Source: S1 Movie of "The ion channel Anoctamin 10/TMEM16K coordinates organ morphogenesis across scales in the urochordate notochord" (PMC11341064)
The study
The authors use tissue-specific CRISPR/Cas9, drugs and quantitative live imaging in embryos of the sea squirt Ciona intestinalis to ask what Ano10 does while the notochord, a rod of 40 cells, is shaped into a tube.

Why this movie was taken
It is the negative control of a set on tubulogenesis, the stage of tube formation; control embryos receive a guide RNA that targets no sequence in the Ciona genome. Confocal time lapse, single panel. Green is hCD4-GFP, driven in the notochord by the Brachyury promoter, marking the plasma membrane. Magenta is Caveolin 1-mCherry, used as a marker of the apical/luminal domain of notochord cells. Transgenes are introduced by electroporation; only some cells appear labelled here. The related figure uses maximum projections with anterior to the left; the movie is probably the same, but this is not stated. The printed clock runs from 00:00:00 to 07:00:00 (read as h:min:s) over 22 frames, so about 20 min per frame. No scale bar is given.

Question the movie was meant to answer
How do the shape, position and membrane and Caveolin 1 signals of control notochord cells change, if at all, during this period?

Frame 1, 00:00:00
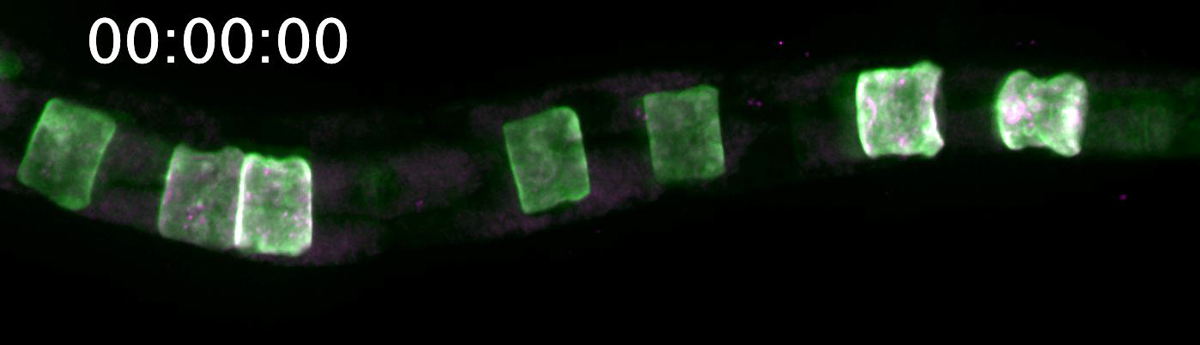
The Ciona notochord is a single file of 40 post-mitotic cells inside a sheath of extracellular matrix, acting as the tail's stiff, flexible axis. In other work, these cells first converge into a stack, then lengthen with the help of an equatorial actomyosin ring. Each then builds apical domains on the two faces touching its neighbours. Secretion and ion-driven water flow are thought to inflate extracellular lumen pockets there, before the cells crawl both ways along the sheath, neighbours flattening onto opposite sides, and the pockets join into one tube [PMC7661463]. Ano10 belongs to a family of ion channels and lipid scramblases. This non-targeting control shows how far tubulogenesis goes with Ano10 intact.

The notochord is now in its stacked, pre-tubular state: mosaic uptake of the transgenes leaves seven brightly labelled, drum-shaped cells, with a fainter one behind the last. Most span the rod's width, and the one touching pair meets at a flat interface without a gap. The two mid-row cells, and the two tail cells, are each separated by about two-thirds of a drum's length, so probably by one unlabelled cell. Caveolin 1 is mostly in scattered puncta, so apical identity is not yet clearly concentrated. The two tail cells differ: Caveolin 1 gathers near some end faces, one end face is concave, and the last cell is waisted. That may reflect equatorial constriction and early apical specialization, though an unlabelled neighbour bulging inward could also cause the concavity.

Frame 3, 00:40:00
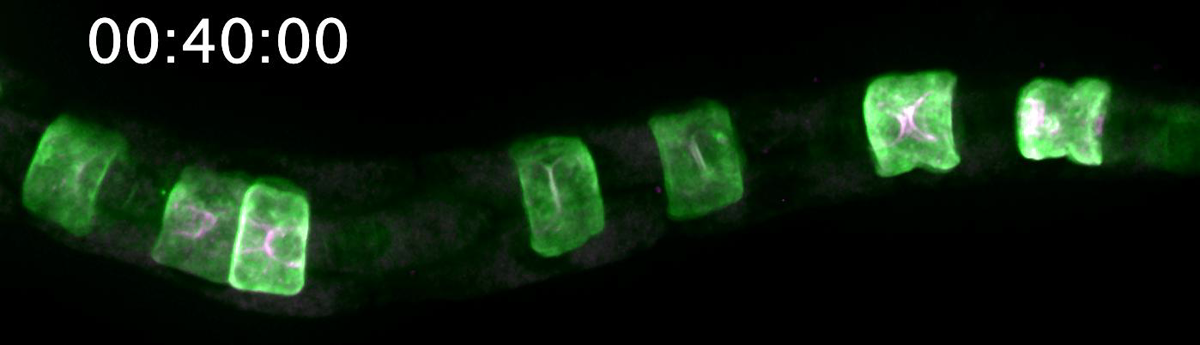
The notochord cells are now building apical domains, and lumen pockets are probably pushing into them from their end faces. In the posterior cell of the touching pair, Caveolin 1 goes from scattered puncta to two arcs by 00:20:00, one at each end face and both bowed inward. By 00:40:00 the arcs deepen until they nearly meet mid-cell. Its partner follows later, with one indentation visible. The puncta thin out meanwhile, so vesicles may be delivering Caveolin 1 to the apical membrane.

The next-to-last labelled cell now has a Caveolin 1-rich X, as expected where two opposed domes come together. The two mid-row cells each show a thin line at their centres, forked at one end in one cell, absent 20 minutes earlier. These cells carry little Caveolin 1 overall, but the line holds nearly twice as much of it relative to hCD4-GFP as the rest of the cell. This is therefore probably the same apposition of apical membranes, reached quickly. The lumen itself is unlabelled, so fluid filling is inferred. Cell rims still span the rod, and the pair remains joined at its edge, which argues for inward remodelling without migration so far.

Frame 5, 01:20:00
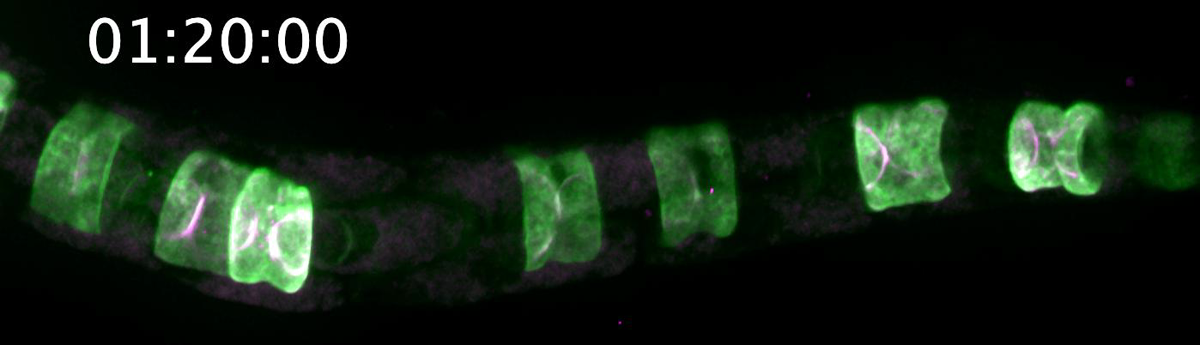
The lumen pockets are now enlarging between neighbours, and each cell is being thinned at its centre from both ends. In the posterior cell of the touching pair, the pocket on its far side widens into a rounded cup rich in hCD4-GFP and Caveolin 1, so apical membrane is probably being added as it grows. A faint opposing arc inside the weakly labelled neighbour bows the other way and moves outward from 01:00:00 to 01:20:00. The two arcs fit opposite walls of one extracellular lens, which strengthens the lumen reading, although the fluid itself is unlabelled.

Opposed pockets seem to compete for space: in the next-to-last labelled cell, the Caveolin 1-rich contact shifts toward its anterior end, perhaps because the posterior pocket pushes deeper. The last cell resolves into two Caveolin 1 arcs with a deep posterior cup, and one mid-row cell now shows two clear domes. Rims still span the rod and the pair stays joined, so pockets show no sign of merging or cells of crawling.

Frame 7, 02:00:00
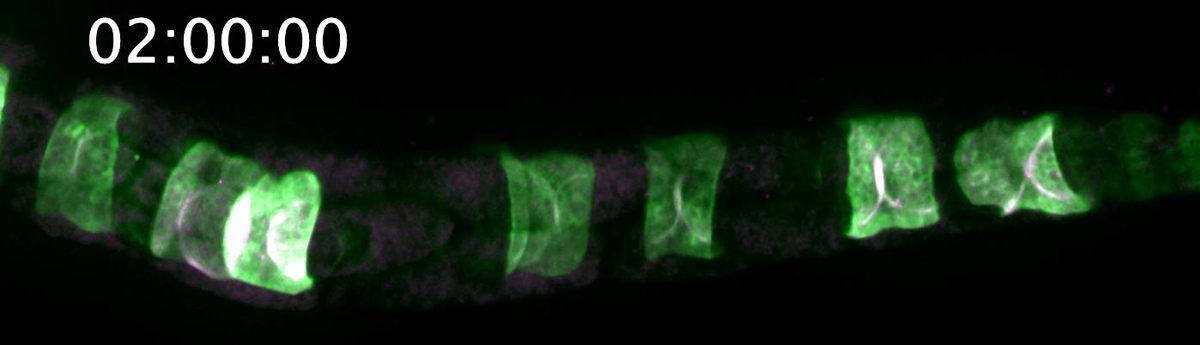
The last labelled cell has probably begun the crawling phase while its neighbours are still thinning. Its two Caveolin 1 arcs meet mid-cell by 01:40:00. Within the next 20 minutes it spreads a broad hCD4-GFP sheet with an uneven, scalloped edge toward the cell in front and extends a pointed corner tailward. In other work, notochord cells crawl both ways along the sheath on actin-rich lamellipodia, and this shape fits. Actin is unlabelled, though, and tilting of the cell could contribute. A Caveolin 1-marked contact remains, so crawling apparently starts before its pockets join.

In the touching pair, a rounded dome has now formed in the anterior partner, opposite a bright crescent in the posterior cell. These fit the two walls of an inflating shared lumen. The partner's dense Caveolin 1 line thins into a fainter arc, perhaps as its apical membrane stretches. The next-to-last cell's contact straightens into a bright septum with forked ends, consistent with opposed domes pressing together. No septum has clearly opened.

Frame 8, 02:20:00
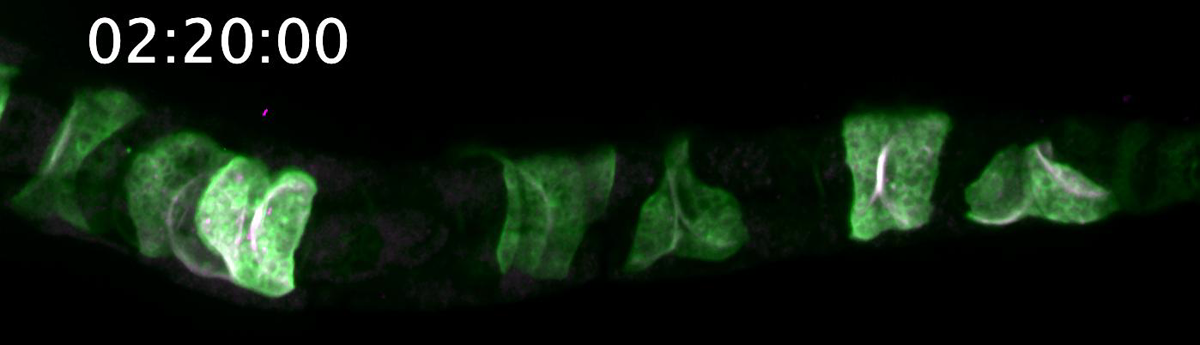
The notochord cells are probably moving as a group from thinning into bidirectional crawling, about 20 minutes after the last labelled cell. The second mid-row cell changes most: its drum-like body becomes two lobes spreading anteriorly and posteriorly along one side of the sheath, while its opposite side narrows. The most anterior full cell skews, with its two sides extending in opposite directions, and the other mid-row and next-to-last cells push out corners. In other work, leading edges at both ends create this bipolar shape, and the last cell's flatter, two-lobed form supports the earlier crawling reading. Passive tilting could add to the skew.

In the touching pair, the posterior cell loses its intense anterior crescent and now shows two close Caveolin 1 lines mid-cell, consistent with opposed apical membranes nearly meeting. The partner's rounded dome persists, so their shared pocket has probably not collapsed. Caveolin 1-marked septa remain in the next-to-last and last cells, so reshaping of the cell edges precedes any clear joining of pockets.

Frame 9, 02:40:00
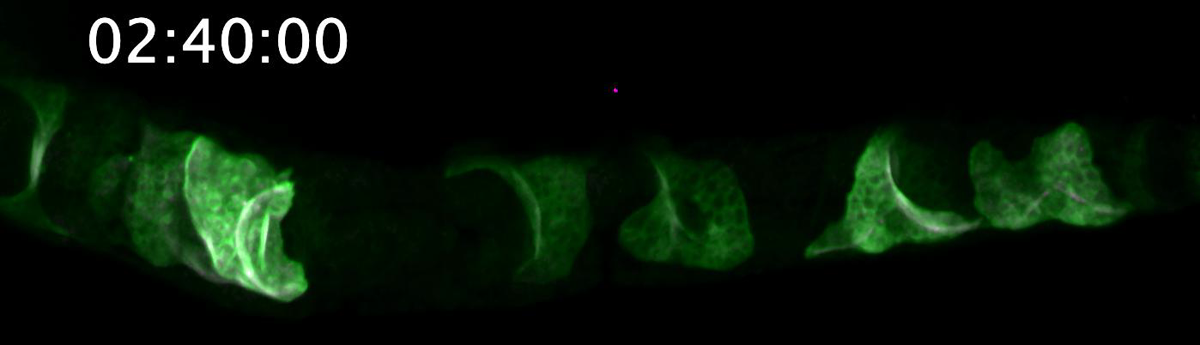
The notochord cells are now combining pocket growth with spreading along the sheath, most clearly in the next-to-last labelled cell. In 20 minutes it turns from a drum into a wedge with thin arms reaching anteriorly and posteriorly along one side, over half again its former length, and its posterior arm just reaches the last cell. One-sided spreading is what other work describes, neighbours flattening onto opposite sides of the sheath as their pockets connect [PMC7661463], which strengthens the bidirectional crawling reading. Its straight septum gives way to a long posterior arc rich in hCD4-GFP and Caveolin 1, with a thinner Caveolin 1 line along the anterior arm. Opposed apical membranes have probably been pushed aside as the posterior pocket enlarged, though tail rotation could exaggerate the change.

Elsewhere, the first mid-row cell opens a deep anterior cup and sends an arm forward. The most anterior cell thins to a narrow partition between two concave faces. The last cell lies flatter along one side; its Caveolin 1 contact looks weaker, but signal in the surrounding tissue drops at the same moment, so no loss of apical marker can be read. Thinning and spreading thus advance together, but asynchronously. Partitions remain in several cells, and with the lumen unlabelled, no pocket can be shown to have joined another.

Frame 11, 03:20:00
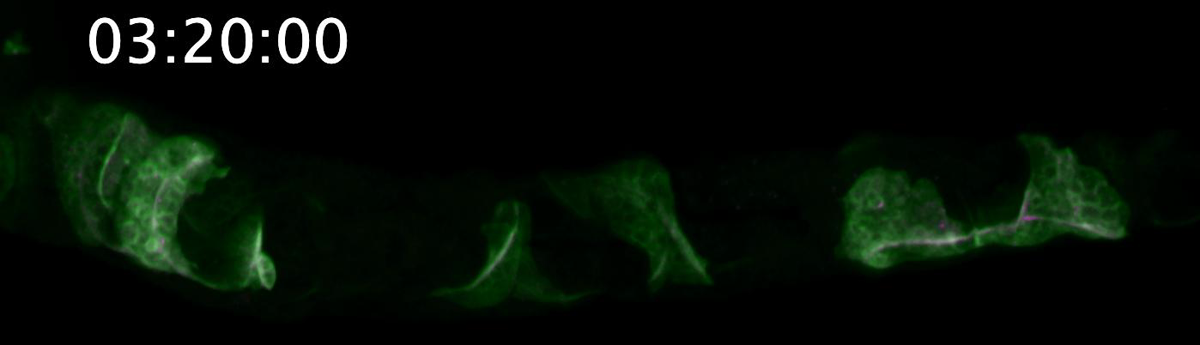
The notochord cells are probably now shifting from solid partitions into a wall around the lumen, as pocket expansion and spreading along the sheath stretch them. The posterior cell of the touching pair opens a large cup by 03:00:00. Twenty minutes later its edge is ragged, and only a thin strand on one side links its vesicle-filled body to a small posterior flap. Its two Caveolin 1 lines separate around this opening, so they were probably opposite walls of an enlarging space rather than opposed membranes about to meet. The strand could be a very thin wall or a link close to failing.

The first mid-row cell narrows, then loses height while extending low arms both ways, the clearest bipolar crawling shape so far; the second stretches obliquely and keeps its septum. Near the tail, the next-to-last cell's posterior arm and the last cell part slightly at 03:00:00, then meet along one side, giving a nearly continuous Caveolin 1 line with a small transverse junction. If adjacent cells flatten on opposite sides, as other work describes [PMC7661463], two cells with one unlabelled neighbour between them should meet in this way, with that neighbour on the far side. Their apical surfaces may now line a shared lumen, although the fluid and the neighbour are unlabelled.

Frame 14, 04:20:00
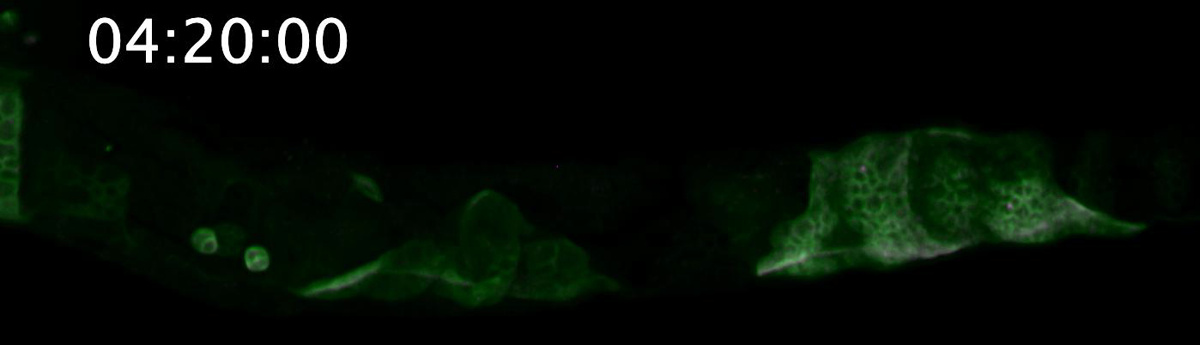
The notochord cells are probably flattening into a shared tube wall. In the tail, the next-to-last and last cells meet broadly by 04:00:00, then form an elongated sheet with tapered outer ends, fitting bidirectional crawling. Their boundary runs across most of the rod, so the unlabelled cell that probably lay between the two drums has moved aside, and the notochord here is no longer a strict single file. A Caveolin 1-enriched edge runs along much of both cells. These post-mitotic cells cannot be dividing, so the finer hCD4-GFP network probably outlines packed vesicles, vacuoles or yolk granules, perhaps a membrane or fluid reserve.

The mid-row cells, also once separated, replace steep septa with low arms and now touch or overlap. The oval outline between them could be the rim of an opening or a tilted partition, so lumen connection remains unproven.

The touching pair's posterior cell sheds vesicle-filled pieces, two of which round up and stay put, while its main body moves anteriorly almost out of view. The thin strand of 03:20:00 was thus probably a failing link, from overstretching or damage. Tail elongation or drift may explain the departure.

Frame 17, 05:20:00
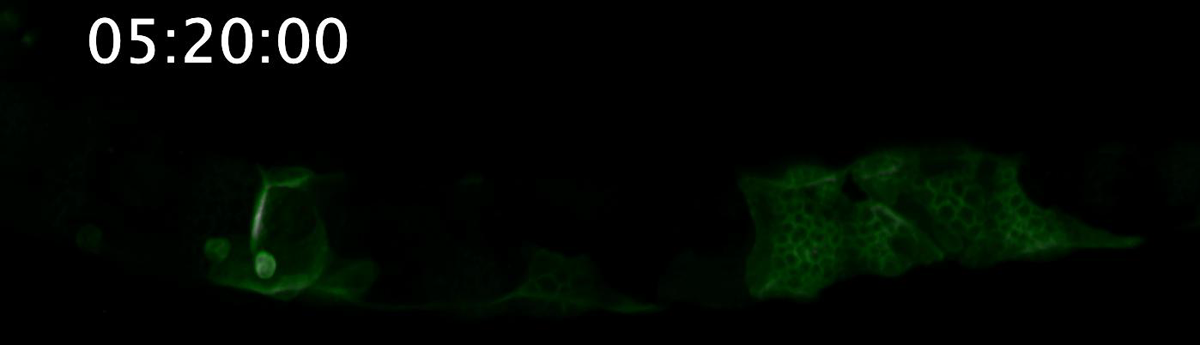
The notochord cells are now probably wrapping around the lumen as a thin, endothelial-like wall. In the tail, the next-to-last cell's tapered front broadens by 04:40:00 into a blunt edge spanning most of the rod, so spreading around the circumference follows spreading along it. Its hCD4-GFP network fills more of the flat sheet, consistent with densely packed vesicles, vacuoles or yolk granules. The transverse boundary with the last cell breaks up and becomes oblique, and a small gap persists beside it from 05:00:00. The neighbours are probably rearranging their contacts, perhaps around an unlabelled cell.

The first mid-row cell shifts anteriorly. A small patch isolated on the opposite side of the rod at 04:20:00 also moves anteriorly, and by 05:00:00 a curved outline with a Caveolin 1-bearing front edge joins the two. The cell has probably reached around the tube, though the front edge could be the rim of an opening, a fold or a contact. The second mid-row cell flattens into a low body with long arms along the sheath. Their overlap at 04:20:00 was therefore transient, not a stable junction. Both markers dim together across the field at 05:20:00, so the weaker Caveolin 1 cannot be read as lost apical membrane.

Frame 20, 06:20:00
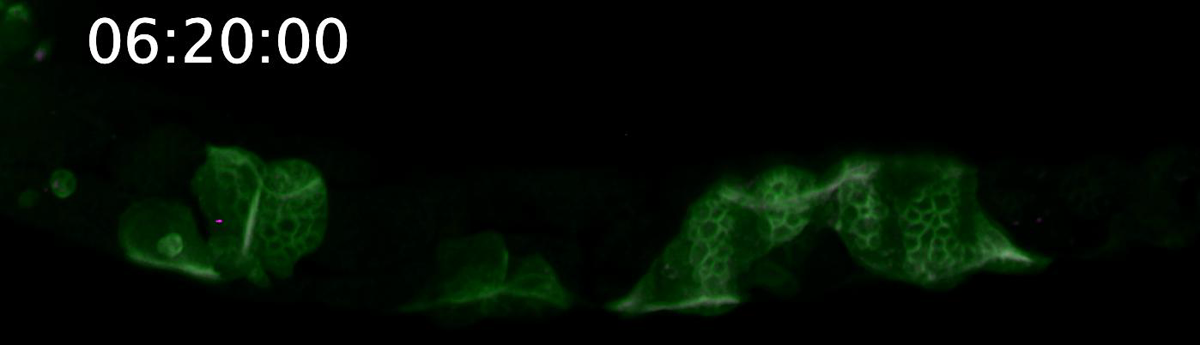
The two tail cells are now translocating anteriorly along the sheath as a thin wall around the lumen, while their contact shrinks. The next-to-last cell sends a long anterior arm along one side by 05:40:00, and its front gains about one rod width over the hour. The last cell's pointed rear withdraws by about two-thirds of a rod width, while faint cells behind it shift much less, so drift alone does not explain the move. A straight boundary over about 60% of the rod's width joins the two cells at 05:40:00; by 06:20:00 only a bridge of about a third remains, on one side, with a bright band of hCD4-GFP and some Caveolin 1. An unlabelled neighbour may fill the notch, as interdigitating wall cells would allow, although tail rotation could exaggerate the tilt.

Both tail cells gather their vesicle-like compartments into clusters separated by smooth, thin sheets; typical compartment size, about a tenth of the rod's width, hardly changes, so this is redistribution rather than general swelling. The first mid-row cell withdraws a transient posterior arm, and vesicle-filled sheets now flank its Caveolin 1 line, so that line is more probably a contact or fold than an opening's front rim. One of the shed, rounded pieces appears to travel almost a rod width anteriorly by 06:00:00, so it is probably loose, perhaps in an open stretch of lumen. Tube continuity remains unproven.

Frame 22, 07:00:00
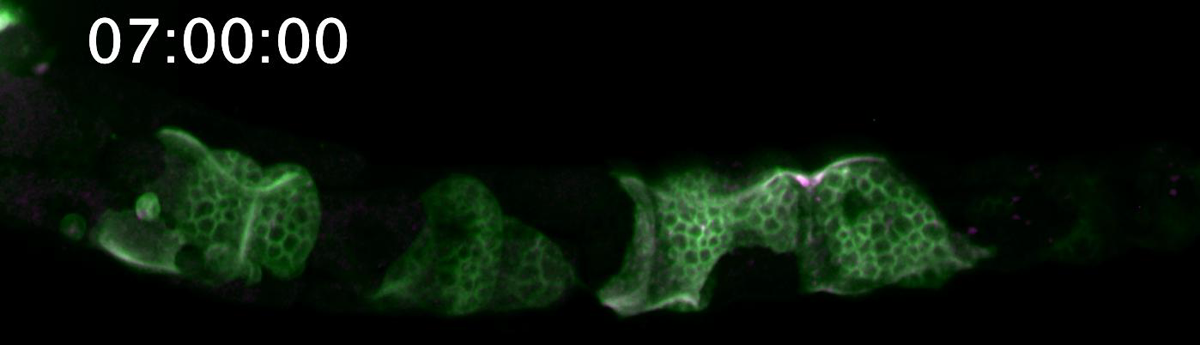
The notochord cells are probably spreading around the circumference as a thin tube wall, while each keeps a sharp border. The next-to-last cell's one-sided anterior arm widens by 06:40:00, and by 07:00:00 its front spans the rod as a concave edge, as if fitting around an unlabelled neighbour, while the last cell's rear point keeps shortening. The second mid-row cell raises a rounded, vesicle-filled lobe and then covers most of the rod's width, though tail rotation could bring hidden parts into view.

Vesicle-like compartments now tile nearly all the sheets in both regions, so the clusters and smooth areas at 06:20:00 were temporary, perhaps through redistribution. The tail cells' bridge narrows further at 06:40:00, to under a third of the rod's width, then widens by 07:00:00 to about 60%, with a visible boundary. Their contact is thus flexible rather than being lost, although the notch beside it persists, supporting interlocking with an unlabelled cell. A Caveolin 1 spot marks the junction only at 07:00:00. It may be apical membrane near the contact, or luminal material like the small Caveolin 1 specks now lying behind the last cell; a general brightness rise prevents reading it as new delivery. Ano10-intact cells thus go from drums through pocket growth and crawling to flat wall cells, though a continuous lumen remains unproven.

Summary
The Ciona notochord becomes a tube without dividing: its cells polarise their end faces, extracellular lumen pockets are thought to inflate between neighbours, and the cells then crawl along the sheath and flatten around the lumen. At 00:00:00 the labelled cells are drums with mostly scattered Caveolin 1. By 00:40:00 several have inward-bowed end faces, and Caveolin 1 is enriched on arcs or septa, including those of the weakly labelled mid-row cells. Through 02:00:00 these domes deepen and matching arcs in neighbours fit growing pockets, while rims still span the rod. The last brightly labelled cell spreads first, near 02:00:00; others skew, extend arms or become one-sided wedges by 02:40:00. Steep partitions give way to low arms and sheets from 03:20:00 to 04:20:00, and the two tail cells, probably once separated by an unlabelled cell, meet. One anterior cell sheds pieces and leaves view. From 05:20:00 to 07:00:00 the remaining cells broaden into flat, vesicle-packed sheets with sharp borders, probably tube wall, and the tail cells move about one rod width anteriorly. Fluid, actin and unlabelled neighbours cannot be seen.

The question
The movie answers this partly. Control cells clearly change shape, from drums (00:00:00) through biconcave cells with central septa (02:00:00) to wedges and bipolar forms (02:40:00) and flat sheets (05:20:00, 07:00:00). Position changes too: the tail cells' edges meet lastingly by 03:20:00 and broadly by 04:00:00, and mid-row and tail cells shift anteriorly. Faint cells behind move less than the tail cells, so drift does not explain it all, though growth or rotation may contribute. hCD4-GFP goes from cell outlines to a vesicle-like network, which the study's DMSO control also shows. Caveolin 1 goes from puncta to arcs and septa, then to contacts and edges; field-wide brightness steps at 02:40:00, 05:20:00 and 07:00:00 prevent quantifying either marker. Pocket fusion and a continuous lumen are not shown. As one embryo without an Ano10-targeted comparison, it cannot show what Ano10 does.

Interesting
First, vesicle-like compartments come to fill the flattened cells, clustering at 06:20:00 and tiling the sheets by 07:00:00, with little change in typical size from 05:20:00. They could store membrane or fluid for the lumen, or be yolk granules. I am confident of the network, but not of its identity or function. Endosomal, lysosomal and yolk markers, a luminal dye and blocked exocytosis could test this.

Second, neighbours differ in timing: the last bright cell spreads about 20 minutes before the others, while Caveolin 1 still marks its mid-cell contact. Crawling may therefore start cell by cell, without waiting for pockets to join. I am moderately sure, since tilting can mimic spreading. Actin and luminal markers in three dimensions, across many embryos, would test it.

Third, the tail cells meet although an unlabelled cell probably lay between them, as expected if adjacent cells flatten on opposite sides [PMC7661463]. Their contact then narrows from about 60% of the rod's width (05:40:00) to under a third (06:40:00) and widens again by 07:00:00, beside a lasting notch. Wall cells may interlock with an unlabelled neighbour through flexible contacts. I am fairly sure of the contact changes and the notch, unsure of their cause. Uniform membrane labelling with a tight-junction marker would test it.

